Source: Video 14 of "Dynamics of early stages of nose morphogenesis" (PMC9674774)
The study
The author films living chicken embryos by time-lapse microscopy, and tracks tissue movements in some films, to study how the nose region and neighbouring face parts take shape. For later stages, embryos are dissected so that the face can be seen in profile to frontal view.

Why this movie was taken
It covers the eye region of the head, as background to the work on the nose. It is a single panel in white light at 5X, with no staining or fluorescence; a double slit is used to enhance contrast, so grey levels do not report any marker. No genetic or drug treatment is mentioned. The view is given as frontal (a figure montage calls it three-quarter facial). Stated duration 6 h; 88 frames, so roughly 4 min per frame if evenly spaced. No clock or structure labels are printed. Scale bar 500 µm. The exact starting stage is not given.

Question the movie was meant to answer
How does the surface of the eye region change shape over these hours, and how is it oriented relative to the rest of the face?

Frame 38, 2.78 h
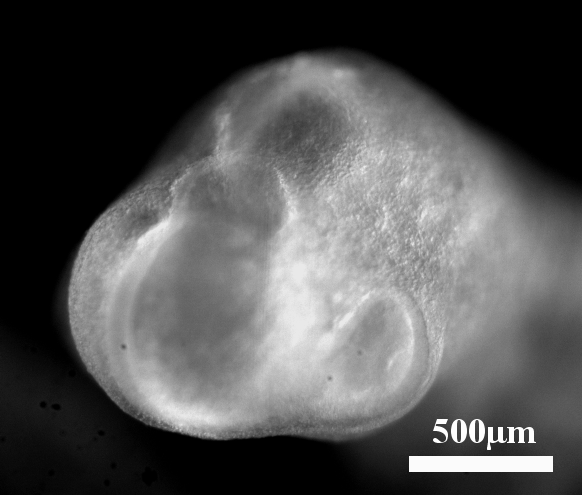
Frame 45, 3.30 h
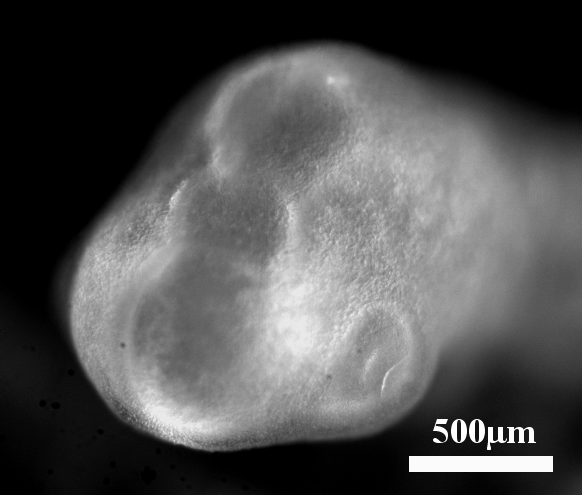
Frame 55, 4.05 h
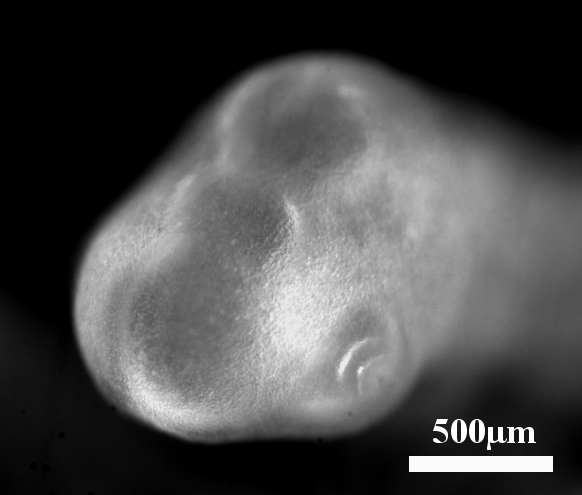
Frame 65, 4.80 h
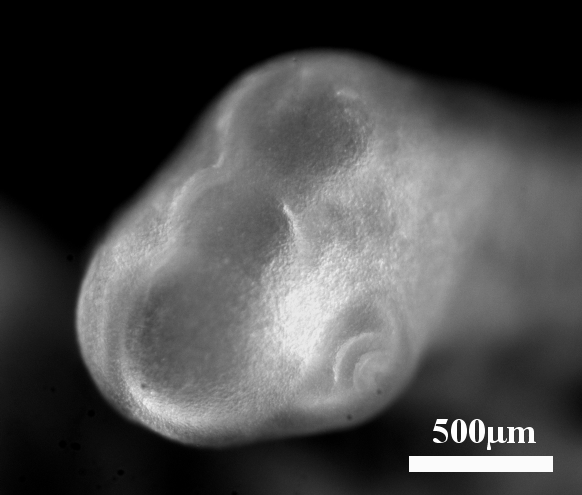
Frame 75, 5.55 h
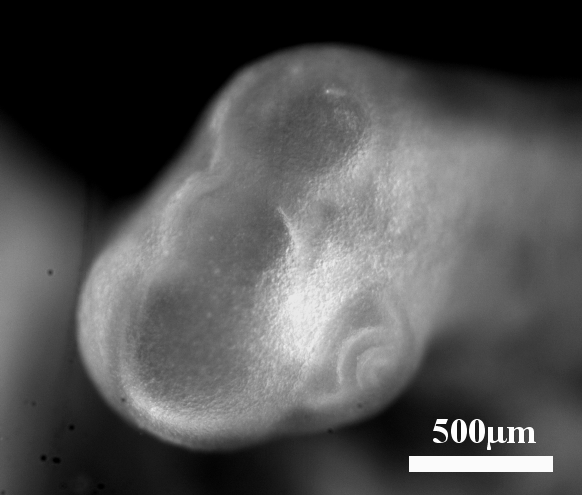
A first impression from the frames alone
Two eye creases keep a fixed spacing while the outer one lengthens around the inner one. Seen: one crescent by about 2.55-2.8 h, a second arc by about 3.1-3.3 h, then concentric arcs around a small spot from 4.2 h to the end. My earlier measurements put their spacing at about 65-80 µm throughout, while the outer arc grew from about 75° to 115-130°. Established: a lens placode sinks by apical narrowing and cell elongation, together with the optic vesicle. Inference: the fold may spread around the circumference at a set distance, as if placed by a pre-set ring such as the lens margin, a matrix-attached zone or the optic vesicle contact edge, rather than moving inward as a closing purse-string. The background predicts no fixed ring spacing. Turning of the eye could expose more of the same arc, so the lengthening is less certain than the spacing.

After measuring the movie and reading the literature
Two eye creases keep their spacing while lengthening
In one chick embryo, two curved lines on the forming eye stay about 60-80 µm apart while the outer one becomes visible over a longer arc, which is most likely the ordinary edges of the developing lens and eye cup, and the film cannot show whether the fold itself spreads.

First, what is missing. This is one eye in one movie, without depth or stain. The test that would decide the question, optical sections of the folds, cannot be run, and the change of view could not be corrected.

In the chick the future lens sinks in from the surface while the eye bulge beneath it folds into a cup, which from outside should give nested rims. The reader saw two creases at fixed spacing, the outer one lengthening, and suggested a fold spreading along a pre-set ring.

Seen: the creases are real. The inner is faint at frames 35-39 and crisp from 41; the outer is clear from 43-46. Spacing stays near 60-80 µm by three methods, dipping to about 63 µm near frame 58. The outer arc grows from about 50 to 110 degrees by three of four thresholds; the fourth shows no steady growth. The inner arc is long throughout.

Timing speaks both ways. Most lengthening falls at frames 50-60, around a leftward shift of about 100 µm, and little follows once the shift ends. But the first 51 µm of shift brought almost none, and lengthening lags by three to four frames. Extent also tracks sharpness and contrast, and the arcs become crisp exactly at the largest picture change, frames 40-42.

Other movies: three of five show eyes with nested rings. In Video 15 they lie 70-95 µm apart, and turning the head cuts the outer gap by about 30-50%. So the measurement does respond to tilt; the main movie lacks the matching rise, which counts against turning as the whole story. The visible span of one ring in Video 15 also changed with turning, but the head edge may contaminate it and the other ring showed no trend. No other movie could test lengthening.

Inferred: the arcs are ordinary lens and eye-cup margins. Margins of one structure keep their distance, so fixed spacing does not favour a pre-set ring. Whether the outer fold really deepens round the rim or merely comes into view is undecided.

The author already describes a double invagination and a propagating fold biased toward the mouth corner, and prints the arcs in Fig. 6B and similar ones in Fig. 11A, without measuring them in the text I read. Reviews cover joint folding and matrix-limited placodes, and a chick fate map notes uneven folding round the cup. What remains is a spacing and an arc length in one eye: known anatomy, low interest.

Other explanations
1. Exposure of an already complete ring by turning, focus or light, about 40% as main cause of the lengthening. For: lengthening falls mostly in the moving period and tapers after it; in Video 15 the visible span of the 260 µm ring changed from 46 and 36 to 84 and 92 deg in frames 1-9 as the head turned, although the nearby head edge may contaminate this; its 177 µm ring showed no trend (86, 106, 108, 72). Against: no spacing rise; lag of 3-4 frames.
2. Real progressive deepening, starting on the face side, about 45%. For: the lag; the inner arc is long while the outer is short; the paper describes a propagating biased fold. Against: no depth data; confounded by motion and focus.
3. A distinct mechanism in which a pre-set ring places the fold, about 10%. For: steady spacing in 1 of 1 eye. Against: ordinary margins predict the same.
4. Inward purse-string: no convergence beyond about 15 µm seen, but slow closure is not excluded, and the slight fall in spacing goes against strictly fixed positions.
5. Artefact only, under 5%: arcs last about 40 frames and similar ones appear elsewhere.

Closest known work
Nearest: PMC9674774 (opened; source), the same film, with double invagination and a propagating face-directed fold; left over are only the spacing and arc length in 1 eye. PMC4302924 (opened; review, figures mouse): joint lens pit and optic cup folding, matrix limiting placode spread, filopodial tethers, apical constriction; no crease kinetics in the passages read. PMC6162748 (opened): restricted expansion by matrix adhesion, the reader's 'matrix-attached zone' idea; no ring kinetics in the passages read. PMC3628928 (opened; chick): optic cup lip, with invagination most apparent dorsally first, so uneven folding round the rim is known; no crease film in the passages read. PMC11888330 (opened; mouse preprint): tension needed for lens vesicle closure; not spacing.

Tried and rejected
Inner-arc circle fits at frames 42-49 and in defocused frames 66-75 were unstable. The spacing step near frame 62 is a peak swap. Correcting for viewing angle failed: landmarks move differently, so no single rigid turn can be removed. A correlation of extent with position (-0.92 to -1.00 for three thresholds; -0.56 for the fourth) is not taken as cause, since both drift with time. Video 15 arc span as a tilt control is only suggestive (head edge, one ring of two). Files 26 and 27 are unsuitable. Seven literature searches returned no title on surface crease spacing in a living eye.

